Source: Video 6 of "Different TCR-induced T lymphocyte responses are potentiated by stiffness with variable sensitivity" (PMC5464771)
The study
The authors place human primary CD4+ T lymphoblasts (effector T cells grown from blood of healthy donors) on poly-acrylamide gels of three stiffnesses (0.5, 6.4 and 100 kPa) and test whether stiffness affects their migration, shape and activation.

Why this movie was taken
It is one of six migration movies, covering the three stiffnesses, each with two coatings: the adhesion molecule ICAM-1 alone, or ICAM-1 plus antibodies against CD3 (which trigger the T cell receptor) and CD28 (co-stimulation). This one is the stiffest gel, 100 kPa, with anti-CD3, anti-CD28 and ICAM-1-Fc. It is a single-panel transmitted-light movie with no fluorescent marker, taken with a 10x or 20x objective within the first 20-30 min of contact with the gel. One image every 5 s; the printed clock runs from 0 to 500 s. No scale bar is shown. Some frames in the file are duplicates.

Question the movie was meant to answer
How do the T cells behave on a stiff gel carrying T cell receptor-triggering antibodies: do they move, how far and how fast, and what shapes do they take?

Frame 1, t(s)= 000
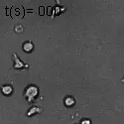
Human CD4+ T lymphoblasts are meeting a stiff gel that carries two competing instructions. Their integrin LFA-1 binds ICAM-1, which in effector T cells normally supports crawling: actin polymerises into a leading lamella, and myosin contracts the rear into a uropod. Anti-CD3 engages the T cell receptor, with anti-CD28 as co-stimulation. In other work receptor signalling strengthens LFA-1 adhesion and, once it passes a threshold, stops migration, so that the cell forms a rounded, synapse-like contact (PMC10137042). Both LFA-1 and the receptor bear force from the cytoskeleton (PMC8880789), and a 100 kPa gel yields little to that pull, so stiffness could tip the balance between crawling and stopping.

At the start the population is mixed. Several cells are round and still refract strongly, so they stand tall with little spreading. Others are already polarised: one is triangular with a long thin process, a lower one is elongated, and a large round cell extends a narrow protrusion that could be a uropod or a new pseudopod. One faint, low-contrast ring is no wider than a round cell, so it need not be a spread cell; it could be out of focus, dying or dead. Shape alone cannot say which cells are migrating, or which have signalled through the receptor; the next frames will test the first.

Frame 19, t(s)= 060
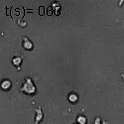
The T cells are remodelling quickly but travelling little: over this minute, most tracked bodies shift by less than one cell diameter. Almost all shift toward the same side, so part of that could be drift rather than crawling.

The large cell has switched sides: its narrow protrusion broadens and merges into the body, then new protrusions rise on the opposite side. This argues against the stable uropod I suggested, and fits actin fronts competing without one winning. The triangular cell stretches between a thin process and a rear knob, then pulls the process in and rounds up while keeping the knob, probably a uropod or tether. Myosin contraction with incomplete adhesion release could explain this.

The elongated cell does appear to crawl, turning as its ragged front swings round. The faint ring shifts and fades along one side into a crescent without spreading or putting out a process, so nothing yet shows whether it is alive. Another cell stays round until it extends a late bud. Receptor-driven stopping is possible but unproven, and clearly not uniform.

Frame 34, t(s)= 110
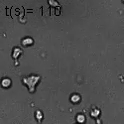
Some T cells now settle into a front-rear axis and crawl. The knobbed cell completes one cycle: its body narrows, a front shoots out between about 85 and 95 s to make a long spindle, and by 110 s the body has shortened forward, trailing the knob on a thin neck. The knob lags and then follows, so it behaves as an adherent uropod rather than a fixed tether. Actin probably drives the extension, and myosin the recoil.

The large cell's competing protrusions resolve into a broad, two-lobed lamella over a tapered rear, but it advances by less than its own length. Near the lower edge, another cell advances with a ragged front and trailing process.

The round cells barely move, and in differing directions, which weakens my drift explanation. The previously crawling elongated cell compacts without net advance. Receptor-triggering antibodies therefore have not stopped every cell; whether the round ones stopped through receptor signalling or weak adhesion remains unclear.

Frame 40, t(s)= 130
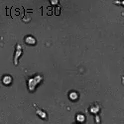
The T cells are choosing between rival fronts and pulling in the losers. In the large cell, one lobe of the two-lobed lamella collapses into a bright, compact knob and is absorbed by 130 s, while the other stays extended, leaving a single-axis cell. Probably actin assembly persists in one lobe while myosin retracts the other. The body gains little ground.

The cell with the knobbed uropod begins a second stretch. It buds sideways toward its neighbour, briefly carries two tips, then keeps the one that skirts past and becomes a spindle. The knob hardly moves and its thin neck fills out, so the rear is still anchored to the gel. The elongated cell near the lower edge swings onto a new axis, with a thin thread reaching a small particle.

Faint suspended particles drift steadily past, and two round cells shift slightly the same way, so I dismissed drift too soon: flow may nudge weakly attached cells. The ragged-front cell shifts similarly, so its short advance is ambiguous.

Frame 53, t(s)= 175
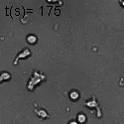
The T cells keep building fronts faster than they move their rears. In the cell with the knobbed uropod, the front swings around the anchored knob, pushes out a faint, thin lamella by 165 s, then gathers the body behind it by 175 s. The neck thins again, but the knob has barely moved in 45 s, so adhesion at the rear, probably LFA-1 or receptor-antibody bonds, still outlasts myosin's pull.

The large cell's single axis proves temporary: its front fans out into a broad lamella with spiky corners over a fixed, tapered rear. The elongated cell near the lower edge spreads into an arch, then compacts without net advance.

The ragged-front cell does crawl: front and trailing end both advance by roughly half a cell diameter or more, away from the particles' drift and while nearby round cells hardly shift, which settles my earlier doubt. The round state seems reversible: the oval cell rounds up, whereas the round cell at the edge elongates, although contact with an unseen neighbour could explain its process.

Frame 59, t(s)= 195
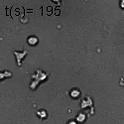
Adhesion at the rear is proving releasable, but the T cells do not all turn that release into progress. The knobbed cell pulls in its front and shortens by 185 s, then sends out two opposing corners and becomes a triangle by 195 s. Its knob creeps sideways by nearly half a round-cell diameter, more than nearby round cells shift, so the anchor is slipping. Probably myosin tension broke some rear bonds while actin restarted on two sides, leaving no single direction and no clear advance.

The ragged-front cell shows the productive version: its front broadens, its tail shortens, and both move forward by over half a round-cell diameter, still against the drift. Near it, two round cells become oval or angular, so they are not inert; contact is not resolved.

The large cell's broad lamella breaks into spiky lobes around one thick, compact lobe, with only a small forward shift that drift could contribute to. The lower elongated cell withdraws its processes and compacts again.

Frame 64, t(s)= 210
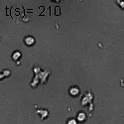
The T cells can abandon spreading within seconds. The knobbed cell pulls in both opposing corners between 200 and 205 s and becomes a compact, strongly refracting body by 210 s, probably as myosin contraction outpaces actin assembly and front bonds release. Its knob hardly moves and stays close by on a very short neck, so rear attachment again outlasts the front. Because this cell was crawling earlier, roundness here can be a phase of the motility cycle rather than a lasting receptor-driven stop.

The large cell exchanges its lobes: the compact one thins into a spiky lamella while its neighbour thickens, and the tapered rear barely moves. Here, then, compaction did not mean that the lobe had lost for good. The lower elongated cell likewise re-extends two processes from its compact body.

The ragged-front cell moves front and tail forward by under half a round-cell diameter, but a nearby round cell and a suspended particle shift the same way, so drift may contribute this time.

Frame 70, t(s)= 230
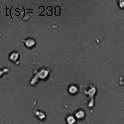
The T cells are resolving rival fronts again. In the large cell the spiky lobe now wins: between 215 and 230 s the other lobe thins almost to nothing, and the body gathers into a compact, strongly refracting mass in front of a straight tail. Because the tail tip and leading edge hardly move, this is repolarisation rather than travel, probably with actin kept in one lobe and myosin emptying the other.

The ragged-front cell turns its split front into progress. Its lobes merge by 220 s, then the front advances by over half a round-cell diameter, more than nearby round cells shift, and throws a thin side process toward one of them. The rear lags, stretching a narrow neck, so rear release is still the slow step.

The knobbed cell extends a pointed process opposite its knob by 225 s and withdraws it by 230 s, confirming that its compact state was a pause. The oval cell, recently rounded, gains a thin process while its body shifts slightly against the drift; this may be a filopodium or a retraction fibre.

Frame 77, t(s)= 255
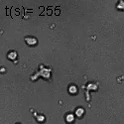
The T cells are now moving their rears, and steering as they do so. The ragged-front cell repolarises: its lobes give way to a front at a right angle to the old tail. The tail thins and advances by over half a round-cell diameter while the neighbouring round cell stays put, so its rear bonds are releasing. The side process shrinks to a thread with a bead, probably a losing front.

The large cell fans its compact mass back into spiky lobes from about 240 s, and its long-fixed tail slips sideways by about half a diameter. This is turning more than travel.

The lower elongated cell rounds its body and shifts against the drift. A small particle follows it, also against the drift, so it is probably tethered by the thin thread. The oval cell's process broadens and follows the body, favouring a trailing rear over a filopodium.

The knobbed cell only extends and withdraws another brief process; body and knob shift together along the drift. The edge cell retracts its process within about 5 s.

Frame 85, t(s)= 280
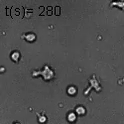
The T cells are now dragging their rears into line with newly chosen fronts. The ragged-front cell loses its side process by 265 s, then fans into a two-horned lamella across its axis. Its straight tail swings and advances by a little over half a round-cell diameter while the neighbouring round cell barely moves, so rear release is real here, probably myosin pull exceeding the remaining bonds.

The large cell does the same with less progress: it spreads a spiky, triangular lamella by 270 s, its tail swings round behind it, and by 280 s the front thickens and pulls in, with only a small net advance.

The knobbed cell's long-lived knob fades and merges into a short point as the body shifts, so this rear structure can be dismantled. The oval cell glides by nearly half a diameter; nearby particles move differently, favouring active movement.

The lower elongated cell absorbs its beaded process, then raises two thin ones from a rounded body. The particle no longer follows it, so my tether reading is weakened.

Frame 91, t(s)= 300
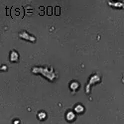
Polarised T cells are rebuilding their fronts while holding rear attachments, so shape changes outrun travel again. The oval cell broadens its short process by 290 s, then passes body mass into it. By 300 s it is a rod with the bulk at the former process end and a slimmer opposite end that hardly moved. My "trailing rear" reading was therefore wrong: its process has become the front.

The ragged-front cell pulls in both horns by 290 s, then extends sideways and bends. Its tail shortens and thickens, probably as myosin draws the rear inward, with only slight tip movement. The large cell fills its narrow neck and elongates, leaving two side spikes.

The lower elongated cell absorbs its processes as its body moves about a third of a diameter their way, perhaps pulled by them. The round cell shifts by nearly half a diameter, then shows a thin stalk on the side it came from; this could be a stretched adhesion or a new protrusion.

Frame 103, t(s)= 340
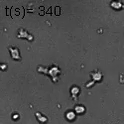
The T cells show that a round body need not mean a permanent stop. The round cell absorbs its stalk by 315 s as its body moves that way, then sends out a longer, lobed process on the same side by 340 s. Its body advances about half a diameter toward the process while the nearby paired cells hold position, so the stalk more likely marked a new front than a stretched adhesion.

The large cell gathers its ragged front into a compact, strongly refracting mass with a side lobe. Its tail tip follows by over half a round-cell diameter, so the rear is releasing, probably as myosin contracts.

The ragged-front cell puts out a spiky rim, then rounds its body while its tail narrows into a rod and swings; body and tail tip each advance by about half a diameter, though a nearby particle shifts similarly. The lower elongated cell tries several processes, then keeps one as a knobbed, probable rear while its body moves away. The rod-shaped cell re-forms lobes opposite a knob, and the compact cell below it extends two opposing points, with little travel.

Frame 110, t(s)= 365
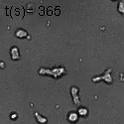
The T cells are converting exploratory protrusions into a single axis, and one turns that into real travel. The formerly round cell confirms that its lobed process is a front: the process forks, fans into a lamella by 355 s, then takes in body mass until the cell is a bent, less refractile column at 365 s. Its rear end stays put, so this is polarisation and flattening more than migration, probably actin-driven.

The ragged-front cell moves furthest. Its body and tail tip both advance by about a round-cell diameter while the formerly round cell's rear stays fixed. The tail necks at 355 s as its tip moves, consistent with myosin pulling against yielding adhesions. A nearby particle drifts partly the same way, but the cell also forks its front.

The large cell balls up its side lobe and absorbs it, extending the other over a nearly fixed tail. The rod-shaped cell withdraws its lobes and compacts, leaving a smaller knob on a thin neck. The cell below it absorbs its points without travelling.

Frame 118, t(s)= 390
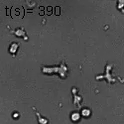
The T cells keep their rears anchored while rival fronts divide the cell, so most of the activity is again reshaping. The formerly round cell shows how a knobbed rear forms: its front frays into prongs beside the paired round cells, body mass shifts forward, and by 390 s the rear has pinched into a compact knob on a thin neck. That end has not moved, so actin probably pulls the cell out while rear bonds hold. One prong points at a round neighbour, but contact is not resolved.

The ragged-front cell, last interval's best traveller, splits into two opposing arms and thins its body. The large cell fills its narrow neck into a column, then divides its front into two compact lobes. Both tails shift by less than half a round-cell diameter, but the paired round cells shift similarly, so drift may explain this.

The compact cell below the rod-shaped one absorbs brief horns, then moves about half a diameter, shortening from the rear and leaving a small bead, probably a retraction remnant. The rod-shaped cell extends a thin process opposite its knob.

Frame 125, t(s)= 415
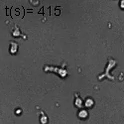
The T cells are emptying their rears into chosen fronts. The formerly round cell completes the step it could not make before: it withdraws its prongs by 400 s, and its rear knob drains into a pear-shaped body. The shrunken rear advances by about half a round-cell diameter, probably as myosin contracts and rear bonds yield, though drift may contribute.

Its paired round neighbours then shift by most of a diameter between 405 and 410 s, ending clustered beside it. They stay round and outpace nearby particles, suggesting weak adhesion; a push, tug or local flow could explain this, as a short process lies between them at 410 s.

The large cell gathers into its lower lobe while the upper thins to a spike; the ragged-front cell extends and broadens one arm. Neither tail clearly outpaces drift. The rod-shaped cell compacts on its neck, leaving its knob nearly fixed. The cell below it thickens and absorbs its bead, so that was a living rear process, not a shed remnant.

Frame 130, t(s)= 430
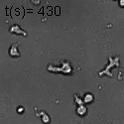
The T cells show here what anchoring does: the attached ones move along their own axes while the round ones are carried. The formerly round cell narrows from a pear into a spindle, its tail tip nearly fixed, while both round neighbours shift together by about half a diameter. Particles mostly drift that way too, so flow on weakly held cells now looks likelier than a push or tug. The lower neighbour ends up meeting the spindle's blunt end; whether a junction forms is not resolved.

The large cell moves front and tail forward together by nearly half a round-cell diameter, mostly by 425 s and across the drift, so this is real crawling, probably with rear bonds yielding. It absorbs its spike, then raises a second lobe.

The ragged-front cell frays its broad arm into prongs without clear advance. The rod-shaped cell fills its thin neck and becomes a wedge, its knob reduced to a tapered rear. The compact cell below grows a corner and shifts slightly against the drift.

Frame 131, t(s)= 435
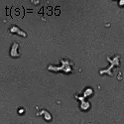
The formerly round cell now looks mechanically coupled to its two round neighbours. Within 5 s its spindle shortens into a small, strongly refracting body, leaving only a short tail, probably as myosin contracts it. Both neighbours shift by more than half a diameter and become drop-shaped, their narrow ends pointing at it; the lower one's stalk reaches it. Nearby particles move much less and in mixed directions, so simple drift, which I favoured at 430 s, is weakened. A tug or swing on cell-cell attachments fits better, perhaps LFA-1 binding ICAM-1 on neighbouring T cells, though the necks could also be the neighbours' own protrusions.

Elsewhere the T cells reshape over held rears. The large cell's second lobe frays into spikes and the ragged-front cell lengthens one prong, while both tails barely move. The compact cell below the rod-shaped one fills its faint upper process and flattens into a less refractile column, its lower end nearly fixed: spreading rather than travel. The rod-shaped cell thickens its tapered rear.

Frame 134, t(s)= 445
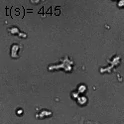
The formerly round cell and its two neighbours now travel as one unit, strengthening the case for coupling. The small, strongly refracting cell pulls in its short tail by 440 s and ends about where the tail tip had been, while both neighbours follow by over half a diameter, close up on each other and largely re-round, with their stalks thinning. Probably myosin shortens that cell toward its last gel attachment, dragging weakly held neighbours. A nearby particle moves partly the same way, so flow may help, and neither junctions nor neck ownership are resolved.

The lower elongated cell swings its body about a nearly fixed, beaded process and becomes lumpy, suggesting a pivot on held bonds. The rod-shaped cell rounds its body and pinches off a rear lobe whose end stays put, so its thickened rear was temporary. The ragged-front cell withdraws side prongs and gathers its front. The large cell reshapes its spikes over a thinner tail with little advance, and the column-shaped cell shortens slightly.

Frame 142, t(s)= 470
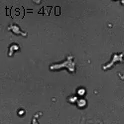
The formerly round cell begins to disengage from its neighbours. It separates visibly from the upper one by 455 s, then spreads a faint lamella on its free side from 460 s, probably by restarting actin assembly there. The bead between it and the lower neighbour then joins the small cell, leaving a gap by 470 s. That bead was therefore probably the small cell's own rear, and any coupling was brief. All three also shift with a nearby particle, so flow contributes.

The lower elongated cell travels well, its body leaving the field while its beaded rear lags close to where it was. A free particle beside the rear moves far less than the body, which favours crawling. The column-shaped cell bends, absorbs a side process and gathers into a strongly refracting head over a thin tail, probably by myosin contraction. The rod-shaped cell extends and shortens a front over a nearly fixed knob.

The ragged-front cell absorbs its tail prong by 465 s and forks its front; its tail advances about half a round-cell diameter, but debris moves similarly. The large cell thickens its neck with little advance.

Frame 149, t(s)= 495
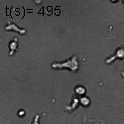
The formerly round cell is crawling away from its neighbours, confirming that any coupling was temporary. Its compact body stretches along its free side from 475 s, frays at the tip by 490 s and then bends, while its small knob moves much less. Actin probably drives the new front while rear bonds hold. The gap to the lower neighbour widens as that neighbour shifts the other way.

The ragged-front cell couples front to rear better: its forked front gathers into a rounded body by 490 s, and its tail advances steadily by most of a round-cell diameter. Nearby particles move in mixed directions, favouring myosin-assisted rear release. The large cell merges its spikes into a smoother wedge, with both ends advancing by less than half a diameter.

The rod-shaped cell empties its body into a broad front; its knob creeps after it. The column-shaped cell rounds up, then buds opposite its held tail. The lower elongated cell leaves only its rear in view; the beaded tip smooths into a tapered tail that stays nearly in place, so the rear is still held while the body lies out of sight.

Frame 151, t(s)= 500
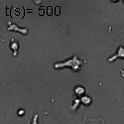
The T cells are still remodelling within seconds as the recording ends. The formerly round cell pulls in the bent tip of its new front while its knob stays almost in place beside the lower neighbour. Its "crawling away" was therefore premature: it reached out, then let go at the front, probably because myosin contraction outpaced actin assembly while rear bonds held.

The large cell breaks its smooth wedge into spikes and one compact lobe, and the ragged-front cell's rounded body becomes angular. Both tails advance by about a quarter of a round-cell diameter while particles move in mixed directions, continuing their slow rear release. The column-shaped cell swings its tail sideways, so that tail is no longer firmly held.

Over 500 s, these cells kept making and withdrawing protrusions, and only some travelled. The large and ragged-front cells did so by small steps that added up along a nearly straight course, while the column-shaped cell mostly retraced its ground. Receptor-triggering antibodies did not impose a uniform stop, but without signalling markers or another stiffness here, the separate effects of receptor and gel remain unknown.

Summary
These T lymphoblasts crawl by repeatedly building rival fronts, keeping one, and then releasing an adherent rear. Actin probably extends the fronts and myosin retracts losing lobes and pulls the rear. LFA-1 on ICAM-1 probably provides much of the grip, with receptor-antibody bonds perhaps adding to it, though no molecule is labelled.

Round and polarised cells coexist at 0 s. The knobbed cell stretches and recoils from about 85 s and becomes triangular at 195 s and compact at 210 s; its first knob is lost by 280 s. The large cell keeps switching lobes, and its tail slips forward from about 240 s. The ragged-front cell travels furthest from 195 s. A long-round cell shows a brief stalk at 300-310 s, sends out a lasting front from about 330 s, meets two round neighbours by 430 s, and has separated from one by 455 s and pulled away from the other by 470 s.

Compared end to end, the short steps I often called reshaping add up along a nearly straight course, so my "little travel" readings undersold the large cell. The faint ring is no wider than a round cell, never polarises and shifts steadily, so nothing shows that it is alive.

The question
Partly answered. Many cells move despite the receptor-triggering antibodies, but unequally. From 0 to 500 s the large cell shifts about 5 round-cell diameters; from 195 to 500 s the ragged-front cell shifts about 6. If a round lymphoblast is 10 µm wide (assumed), that is roughly 6 and 12 µm/min; human T lymphoblasts on ICAM-1 alone moved at about 13-17 µm/min in another study (PMC2994845). Drift adds uncertainty: the faint ring moves nearly three diameters the same way by 415 s. However, particles end up displaced in different directions and show no shared step, so one shift of the whole field does not explain the travel. The column-shaped cell (the former knobbed cell) shifts under two diameters.

Shapes include round, triangular, rod, spindle and forked, with spiky lamellae and thin or knobbed tails (0, 195, 300, 430, 500 s). In the companion 100 kPa movie with ICAM-1 alone, some cells also stay round for 500 s beside reshaping, polarised ones, so roundness by itself does not report receptor signalling. Moving while stimulated is not unusual: most resting human T cell subsets spend more time in motile kinapses than in stable synapses on continuous stimulatory surfaces (PMC5775504). Stiffness and receptor effects cannot be separated here.

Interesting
1. Rear adhesion often outlasts the front: knobs stay put while fronts collapse (205-210 s, 500 s). Rear release may limit speed. In other work, T lymphoblasts with calpain blocked fail to turn over rear LFA-1 adhesions, elongate and slow to about 4 µm/min (PMC2994845), so calpain is an alternative to myosin pull alone. Fairly sure of the behaviour, unsure of the cause. Test: interference reflection and traction imaging with LFA-1 blockade, calpain inhibition or myosin inhibition.

2. A round cell becomes polarised late (330-365 s), so roundness is not always a lasting stop. It could reflect delayed adhesion or changing receptor signals. Sure of the switch, not of its trigger. Test: calcium and actin reporters together, on gels with and without anti-CD3.

3. Three cells cluster and shift together, then partly separate (405-470 s). Brief T cell-T cell adhesion through LFA-1 and ICAM-1 is possible, since activated T cells aggregate this way in mouse tumours (PMC6143661); flow is the main alternative. Low confidence. Test: higher-magnification membrane imaging, cell-side ICAM-1 blockade or knockout, and fiducial beads in the gel to measure drift.

